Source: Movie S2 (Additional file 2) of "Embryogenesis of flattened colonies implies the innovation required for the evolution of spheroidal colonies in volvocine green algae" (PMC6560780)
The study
The authors film and immunostain embryos of two colonial green algae with flattened colonies, Gonium pectorale and Tetrabaena socialis, to compare how their colonies form with what is known from relatives that form spheroidal colonies.

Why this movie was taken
It follows embryogenesis in G. pectorale (strain 2017-0423-IsgGo1, untreated) from the anterior-lateral view; a companion movie gives the anterior view. Mature vegetative colonies were mounted under an uncoated coverslip and imaged by transmitted light with Nomarski interference optics. There are no fluorescent markers: green is the chloroplast, and the transparent region opposite it is the apical end of each protoplast (the side with the basal bodies), so together they show its longitudinal axis. Single panel; one image per minute, clock in h:min (00:00 to 02:13), playback 900x. Scale bar 5 µm. Embryos moved and rotated during filming, so image position and angle were adjusted manually afterwards.

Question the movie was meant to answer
How do the shape, position and orientation of the daughter protoplasts, and the form of the cell layer, behave during embryogenesis?

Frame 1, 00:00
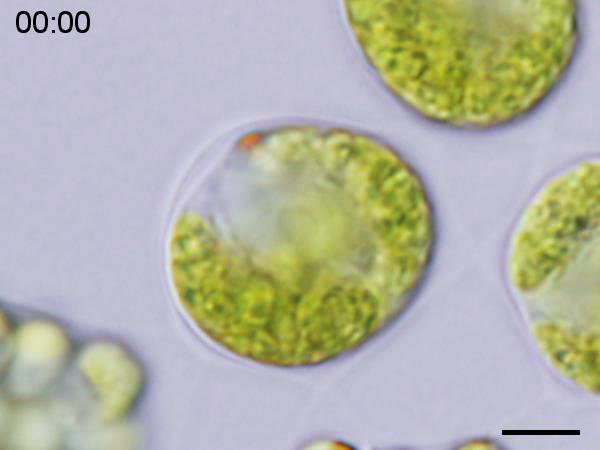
In *Gonium pectorale*, a mature cell of the flattened colony makes a whole daughter colony by multiple fission. It first grows large, then divides rapidly, typically three or four times with no growth in between, giving 8 or 16 daughter protoplasts inside the mother cell's wall. In volvocine algae, incomplete cytokinesis leaves cytoplasmic bridges that hold the daughters together as a sheet. Spheroidal relatives form a curved sheet with the apical (flagellar) ends facing inward, then turn it inside out. The movie asks how a flat colony compares, by following each protoplast's axis from basal chloroplast to clear apical end.

The central cell is still undivided, about 17 µm across, with no cleavage furrow. Its cup-shaped chloroplast lines the base and sides and opens toward a transparent apical region, so one longitudinal axis is readable. The orange-red eyespot lies at the chloroplast's edge beside that opening. The rounded bodies in the chloroplast may include a pyrenoid, and the nucleus probably lies in the paler interior, though neither is resolved. The protoplast has pulled away from its wall at the apical end, perhaps in preparation for cleavage. Adjacent large cells look undivided too, but a cluster of small protoplasts nearby has already cleaved, so embryos here are not in perfect synchrony.

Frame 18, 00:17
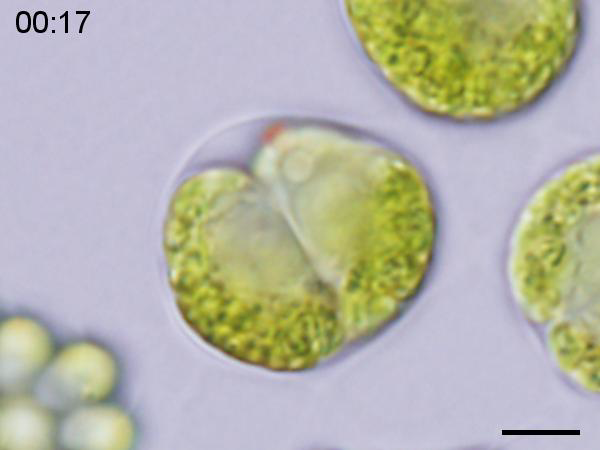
The protoplast completes, or nearly completes, its first cleavage, a longitudinal split that leaves two similar-sized daughters inside the unchanged mother wall. It stays undivided through 00:06. By 00:07 a furrow notches the clear apical end, and it then advances mainly from there toward the base, reaching between the chloroplast lobes by 00:14; a shallower basal notch joins in from about 00:10. In *Chlamydomonas*, such furrows start near the basal bodies and follow rootlet and phycoplast microtubules, and in *G. pectorale* embryos microtubules also mark the division planes (PMC5717801). The same machinery probably works here, though none of it is visible.

Each daughter inherits part of the chloroplast along its outer and basal side, with its clear cytoplasm against the new boundary, so both keep readable axes. Only one retains the old eyespot. A clear vesicle near that daughter's apex appears, shrinks and reappears, perhaps a contractile vacuole still cycling. Any cytoplasmic bridges between the daughters are unresolved.

The neighbouring large cell now has a notch between its chloroplast lobes, so it is probably starting cleavage slightly later.

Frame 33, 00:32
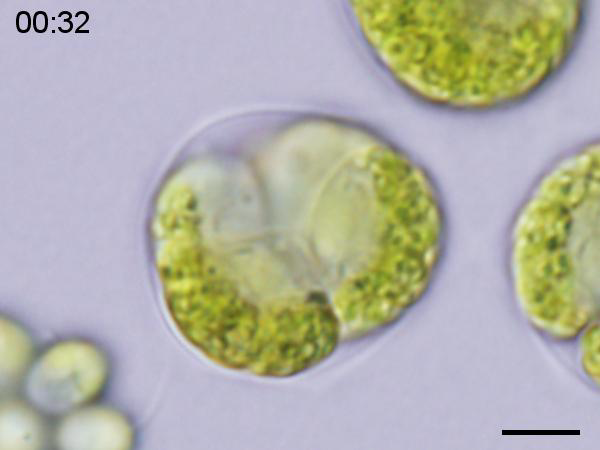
Both daughters have begun the second cleavage almost together, nearly 20 minutes after the first furrow appeared. They hold the two-cell form until 00:25. At 00:26 a curved boundary appears inside the daughter that carried the eyespot, and by 00:27 a new boundary crosses the clear cytoplasm of its sister, roughly perpendicular to the first plane. By 00:32 four protoplasts can be recognised. Division again leads from the clear side: in the sister the partition is sharp centrally, while the basal chloroplast is only indented and not clearly separated. The embryo enlarges little, as expected of division without growth.

Before furrowing, between about 00:18 and 00:24, the chloroplast clears from the sister's apex, through retraction or slight rotation. The clear regions now gather toward the embryo's middle and anterior side, with chloroplasts outward and basal. The sharp eyespot is lost by about 00:22, but its orange tint persists as a blurred patch at the same apex to 00:32, so it has more probably moved out of focus than been taken apart.

The neighbour's notch has become a deep furrow, supporting slightly later cleavage there.

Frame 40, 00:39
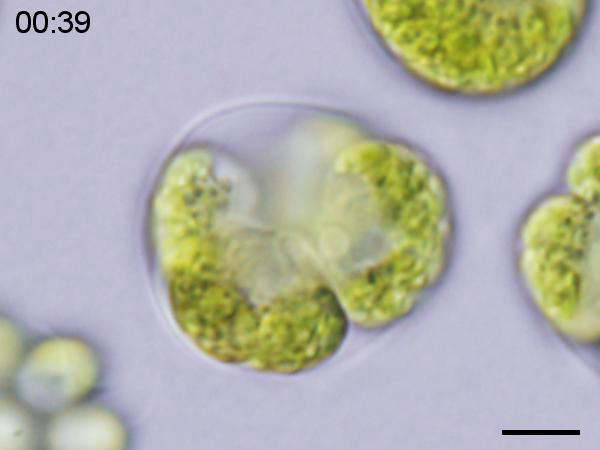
The four-protoplast embryo mostly consolidates its second cleavage, and its protoplasts begin to round up and part. The cleft between the two original daughters widens and deepens from the basal side, while a space opens among the clear apical ends toward the anterior. With chloroplasts outside and basal, the layer now looks cup-like rather than flat, perhaps because dividing protoplasts splay apart while joined near their bases or centre; bridges are unresolved, and slight rotation or a focal shift could exaggerate the hollow.

In the first daughter's pair, the chloroplast's paler and darker portions now meet near the partition, suggesting that it is reaching the base. The darker portion gains a notch on its apical side by 00:39, possibly preparing for a third cleavage, but no new boundary is established.

The neighbour shows the fastest change: a shallow indentation on its chloroplast-lined surface at 00:37 becomes a deep cleft by 00:39. This is probably its second cleavage, with the furrow emerging basally after internal partitioning.

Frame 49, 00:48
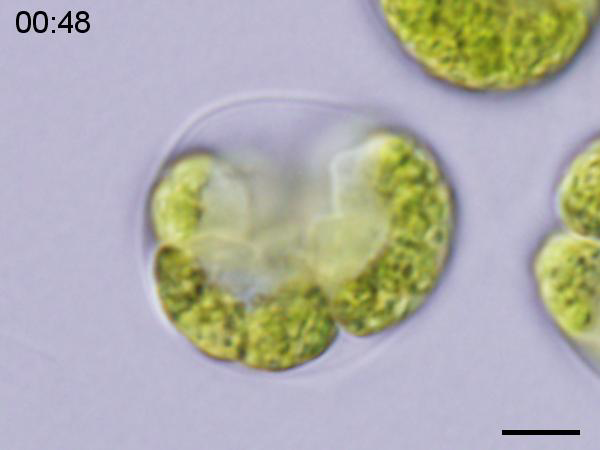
The embryo finishes its second cleavage on the basal side and enters the third, moving from four protoplasts toward eight. In the first daughter's pair, the paler and darker chloroplast portions stay in contact until about 00:45. A notch then opens between them at the outer surface and becomes a clear cleft by 00:48, so this furrow reaches the base almost 20 minutes after it appeared centrally.

The darker protoplast's apical notch, suspected earlier as a sign of third cleavage, continues by about 00:41 as a line through the chloroplast to a shallow basal indentation, and the line deepens by 00:48. This protoplast therefore probably starts its third cleavage before the second has been completed at the base. Across the embryo, one clear apex has a smooth outline at 00:45 but is stepped into two by 00:48. Its chloroplast still looks continuous, again suggesting that division leads from the apical side.

Clear ends still face the hollow, with chloroplasts outside. The cup's persistence makes a passing focal effect less likely. The cleft between the original daughters becomes shallower, perhaps because they press together again as they divide.

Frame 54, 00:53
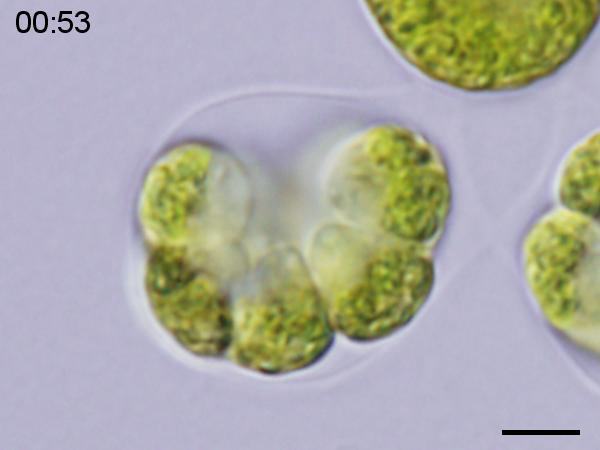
The embryo carries its third cleavage through to the basal side and approaches the eight-protoplast state, although only about five protoplasts are in clear view and the full count is unresolved. In the protoplast whose apex had just stepped into two, the chloroplast stays continuous until 00:50. Its outer surface is notched by 00:51 and split by a cleft by 00:53. This confirms apical-to-basal progress, taking about five minutes rather than almost 20 for the earlier furrow, perhaps because the smaller protoplast offers a shorter path.

In the darker protoplast, the line through the chloroplast becomes a true gap between two daughters, about 12 minutes after the line first crossed it. Furrows of the same round therefore differ widely in pace, and path length alone may not explain it. One daughter's clear apex emerges as a dome from 00:50, giving it a tapered shape; it probably rounds up after cleavage, though slight rotation may help expose it.

The apices become separate, rounded domes facing the hollow, with chloroplasts outward. The layer therefore remains a cup, its protoplasts apparently in contact mainly below their apices, with no sign yet of flattening.

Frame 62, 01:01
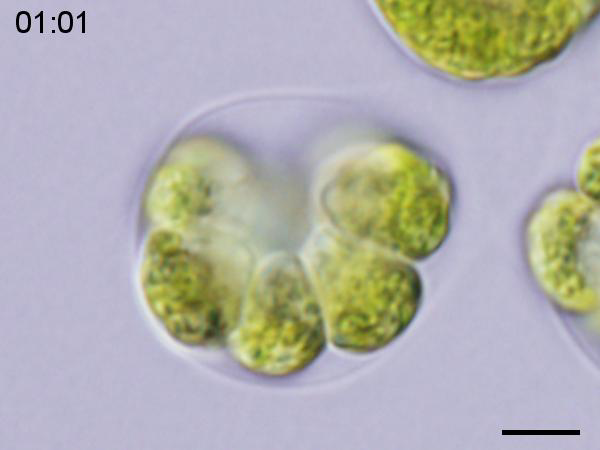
The embryo appears to pause between cleavages: no new furrow appears in the protoplasts in view, while the existing daughters finish parting and change shape. Between the two most recently separated daughters, the boundary sharpens into a continuous line from the hollow to the outer surface by about 00:57, and their basal ends then round away from each other.

The neighbouring protoplasts become clearer wedges. Their clear apices narrow into blunt tips, most gradually in the middle one, while the broad, chloroplast-filled bases stay outward. This probably reflects packing along lateral contacts as rounded daughters press together, perhaps with active shaping by the cytoskeleton. Slight rotation contributes, since the opposite upper protoplast blurs and one two-lobed chloroplast comes to look single.

Narrow apices facing the hollow fit a concave layer, so the cup persists and no flattening or inversion has begun. The earlier cleavages began nearly 20 minutes apart, so a fourth may be near, if this embryo makes 16 protoplasts.

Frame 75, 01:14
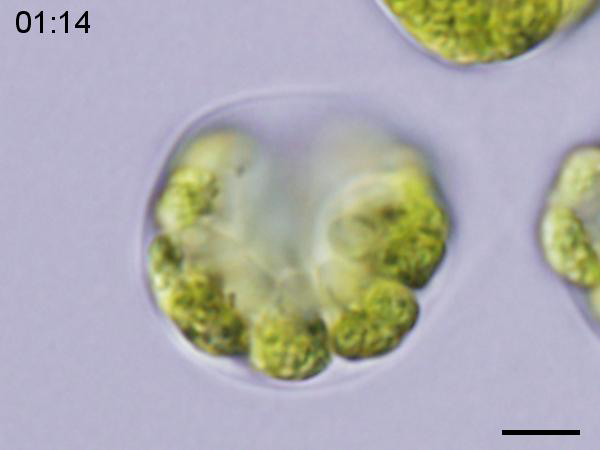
The embryo leaves its pause and probably begins a fourth cleavage, the step that would take it from eight protoplasts toward sixteen. Until about 01:08 the protoplasts keep their number and wedge shapes. By 01:10–01:12 the middle protoplast's chloroplast has withdrawn toward its base, leaving a clear apex, and its neighbour's apex also clears. Similar clearing preceded the second cleavage, so it may reflect chloroplast and nuclear repositioning for mitosis, although slight rotation could contribute.

The apices then change quickly. One protoplast on the flank has a single smooth dome until 01:13, but by 01:14 a second curved outline lies inside it. In the same minute the middle protoplast's broad apex gives way to smaller outlines among its crowded neighbours. These fit new partitions starting at the apical side again, though they cannot yet be told from overlapping cells. The neighbour's chloroplast turns from one rounded mass into two lobes by 01:14, but no boundary runs between them, so this change of shape alone is not evidence of cleavage. The step comes roughly 25–30 minutes after the third cleavage was well under way, later than the earlier rhythm suggested.

Clear apices still face the hollow with chloroplasts outward, so the layer remains a cup while it divides.

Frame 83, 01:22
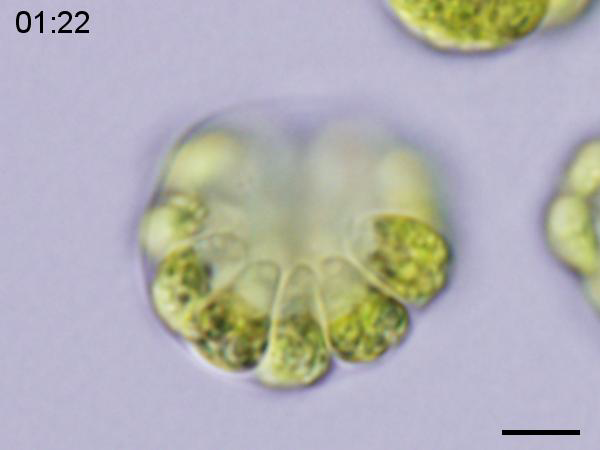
The embryo passes through its fourth cleavage, and its protoplasts take on tall, tapered shapes packed side by side in an orderly, still cup-shaped layer. The darker protoplast beside the middle cell shows the division best: its single broad apex, still whole at 01:13, is replaced by two domes by 01:15–01:16, and by 01:22 it is two cells, each with its own chloroplast portion and apex. On the opposite flank, a crisp, tapered cell stands out by 01:16 while its companion blurs; division probably produced the pair, with rotation or a focal shift adding to the contrast. The apical changes fall within about three minutes, so the protoplasts in view divide almost together. About eight are visible, some blurred, and a total of sixteen cannot be confirmed.

The crowded clear apices resolve by 01:18 into separate domes with nearly straight lateral boundaries, and by 01:22 the middle protoplast is a narrow wedge about 8 µm long, its chloroplast at the broad outer base and its clear tip facing the hollow. Packing of newly narrowed cells, perhaps with cytoskeletal elongation, could produce this.

The neighbour keeps one apex over one uneven chloroplast; if it has divided, its sister lies out of focus.

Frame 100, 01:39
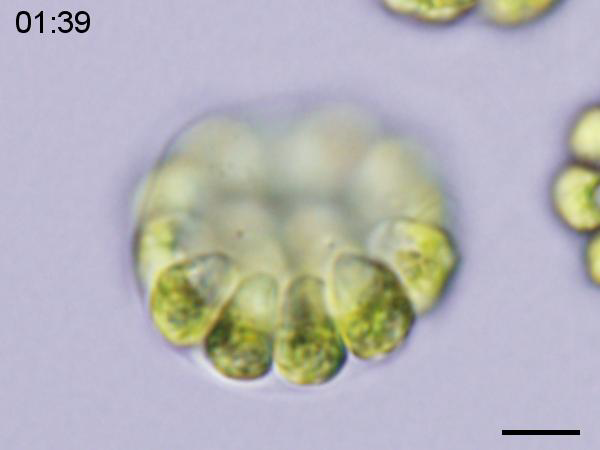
The embryo probably leaves cleavage behind and begins shaping its finished cell sheet. No protoplast in clear view divides over these 17 minutes. Instead, their bases round up while their clear apices broaden into smooth domes, and the middle cell changes from a narrow wedge to a slightly shorter pear, about 7 µm long. Packing forces may be relaxing as the cells settle after division, although slight tilt could also shorten them.

Pale, out-of-focus protoplasts emerge inside the ring from about 01:30, and by 01:39 two can be recognised there. Together with the peripheral ring, they bring the visible total to about twelve. This strengthens the case for a fourth cleavage and fits the usual sixteen-cell *Gonium* plan of four central and twelve peripheral cells, though not all sixteen can be counted.

The peripheral protoplasts keep their chloroplasts outward and apices inward, so the sheet is still concave on its apical side. The clearer view of the central cells could mean the cup is starting to open, but rotation could reveal them too.

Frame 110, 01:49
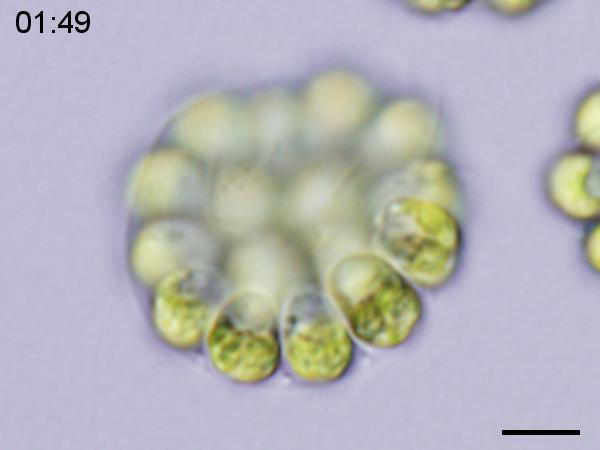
The embryo now shows a body plan consistent with a sixteen-celled *Gonium* colony, and its sheet may be opening. Pale basal or central bodies resolve gradually until 01:47 and more abruptly by 01:49, when about four protoplasts can be made out inside a ring of about twelve. This makes a completed fourth cleavage much more likely, although several cells remain blurred.

The protoplasts continue to settle into separate forms. The middle cell's narrow, darkish apex broadens into a clear dome over its basal chloroplast, giving a more ovoid outline, and a gap opens between it and one neighbour by 01:49. Relaxed packing and cytoskeletal reshaping could contribute.

Peripheral apices still point toward the interior. The ring lengthens from near side to far side by about 2 µm in these ten minutes but widens by only about 1 µm across. The slow widening fits a shallower cup, while the extra near-to-far gain and its abruptness suggest that tilting toward the anterior view contributes, so flattening is not yet proven. From about 01:42 faint threads lie near the rim, and by 01:47 some cross the hollow on the apical side. They change position from minute to minute, so they are probably young flagella, although no attachment is resolved.

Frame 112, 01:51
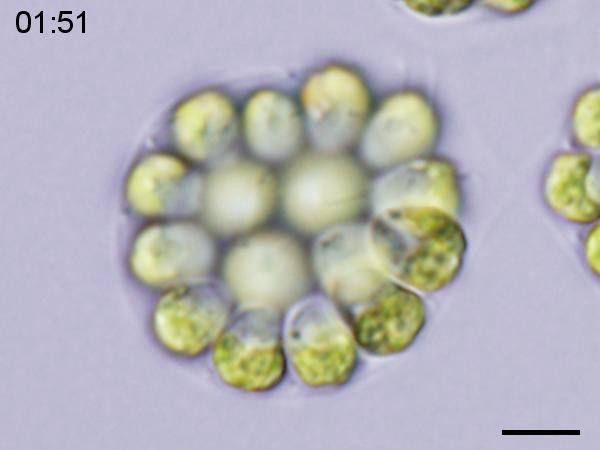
The embryo is now clearly a sixteen-celled *Gonium*: twelve protoplasts form the rim and four the centre, all countable by 01:51, which confirms the fourth cleavage. The abrupt exposure of the centre in these two minutes comes mainly from the colony tilting toward the anterior view. The far-side and central cells sharpen together while near-side cells stay readable, and one near-side rim cell slides outward, uncovering the fourth central cell with its own clear apex and chloroplast-bearing base. The ring stays about 22 µm wide across the tilt, while from near side to far side it lengthens from about 20 to 21 µm, the pattern a tilt would give.

Any further opening of the cup in this interval is therefore small. Rim apices still point inward, and near-side cells still overlap their neighbours, so the layer remains concave in this view.

An eyespot resolves at the side of one far rim cell's chloroplast by 01:50–01:51, where a blurred orange patch had been since about 01:25. It lies on the same flank as the mother's old eyespot, so it may well be that one, carried through the divisions by one lineage.

Faint threads outside the rim and across a central cell add modestly to the suggestion of young flagella, though no attachment at an apex is resolved.

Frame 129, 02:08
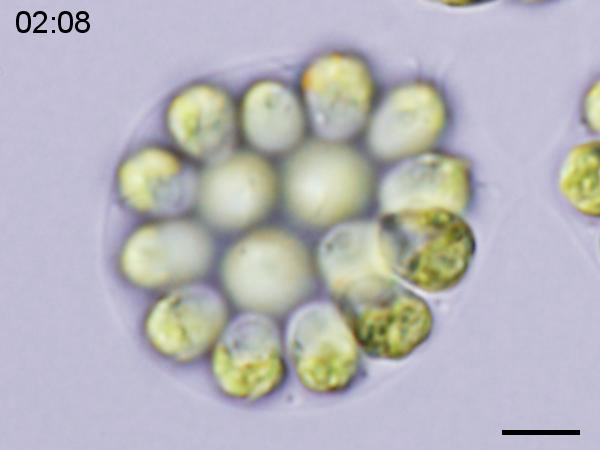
The sixteen-celled embryo spreads slowly and keeps its arrangement: no cell divides or changes neighbours. The ring widens from about 22 to 23 µm in 17 minutes and lengthens by a similar 6% in the other direction, from 21.3 to 22.6 µm. A pure tilt would not stretch both axes alike, so this is probably real spreading of the colony. The faint surrounding envelope also extends outward, so swelling wall or matrix, slight cell enlargement, or further opening of the sheet may each contribute.

Rim apices still point inward, and near-side cells still overlap a central cell, so the layer probably remains shallowly concave and has not turned inside out. The faster opening around 01:49–01:51 therefore probably owed much to tilt.

Round clear vesicles stand out in two rim apices around 02:00–02:02, then become indistinct, perhaps contractile vacuoles cycling. The single eyespot is sharpest between about 01:54 and 02:03; it remains on the same rim cell, consistent with an inherited eyespot, although a newly assembled one is not excluded.

The threads that persist lie outside the rim beside outer, chloroplast-bearing ends. Young flagella bent outward from the apices could lie there, but no attachment is resolved.

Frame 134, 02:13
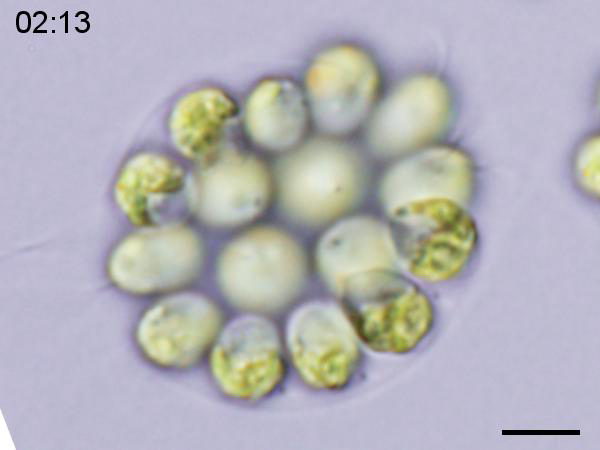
The sixteen-celled embryo keeps its architecture to the end of the movie, with no new division and no inversion. The protoplasts are almost unchanged until 02:11, then shift together at 02:12. Two blurred rim cells suddenly show crisp, cup-shaped chloroplasts opening onto clear apices, while a rim neighbour loses its basal-apical contrast. A change this abrupt and coordinated fits a tilt or focal shift rather than cell reshaping, so the slight apparent widening of the ring is weak evidence for further opening.

The newly readable rim cells carry their chloroplasts outward and clear apices inward, like those on the opposite flank. The central cells look round and show no side-on axis, as expected if seen nearly end-on. The sheet is therefore probably still shallowly concave on its apical side, having opened only partly from the earlier cup. In the companion film of a hatching *G. pectorale* colony, rim cells seen from the front also carry chloroplasts outward and clear ends inward, so this arrangement may already be close to the final one, with little flattening left to come.

A long faint thread runs outside the envelope at 02:13, but without an attached apex it cannot be assigned to a young flagellum.

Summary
*Gonium pectorale* builds a daughter colony by dividing one large cell repeatedly inside its mother wall, with little growth between divisions. Furrows that begin beside the clear apex share the chloroplast among daughters, which in related algae stay linked by cytoplasmic bridges (unresolved here). The central cell began its first cleavage at 00:07, its second at 00:26–00:27 and its third around 00:40–00:48. By 00:39 the four protoplasts formed a cup, with apices facing the hollow and chloroplasts outward. After a pause around 00:53–01:08, the apices divided almost together at about 01:14–01:16 in a fourth cleavage. The protoplasts narrowed into wedges by 01:22, then rounded into pears and ovoids. Sixteen became countable at 01:51, twelve around four. The ring widened slowly from about 20 µm at 01:22 to about 23 µm at 02:08 without further division. The sheet probably opened partly, but did not turn inside out.

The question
The movie answers partly. Shape is clear: wedge-shaped protoplasts (01:01, 01:22) become pear-shaped, then ovoid (01:39–02:13). Position is clear only late, when the twelve-plus-four arrangement holds from 01:51 to 02:13. For orientation, readable axes keep the apex toward the hollow and the chloroplast outward (00:39, 01:14, 01:49), with no apical-basal reversal seen. Central axes and subtle rotations cannot be followed. The layer is a cup from 00:39 and appears shallower by 02:13, but tilt and focal shifts (01:49–01:51, 02:12) prevent measurement of its curvature. I saw no full inversion. In a companion film of a hatching colony the rim cells keep the same orientation, so the last arrangement here may be close to the final one.

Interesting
First, the second-cleavage furrow took almost 20 minutes to reach the base in one pair, whereas two third-cleavage furrows took about five and about 12 minutes. A shorter path may speed later furrows, but the difference within one round suggests that other factors, such as viewing angle or chloroplast bulk, matter too. I am moderately confident of the timings in these three cases. Membrane and microtubule imaging in many embryos, with cytoskeletal inhibitors, would test this.

Second, the sixteen-cell ring grew about 6% along both axes as its envelope expanded (01:51–02:08), without division. Tilt alone would not stretch both axes alike, so matrix swelling, cell enlargement or opening of the cup probably contributes. My confidence is moderate for the spreading and low for its cause. Three-dimensional imaging under altered osmolarity or after wall removal would help.

Third, only one first daughter kept the old eyespot, which blurred after about 00:22; an orange patch on the same flank from about 01:25 resolved into one rim cell's eyespot at 01:50–01:51. The old eyespot may therefore pass intact to one of sixteen cells, but it could not be followed between about 00:36 and 01:25. A tagged eyespot protein and lineage tracing would settle this.

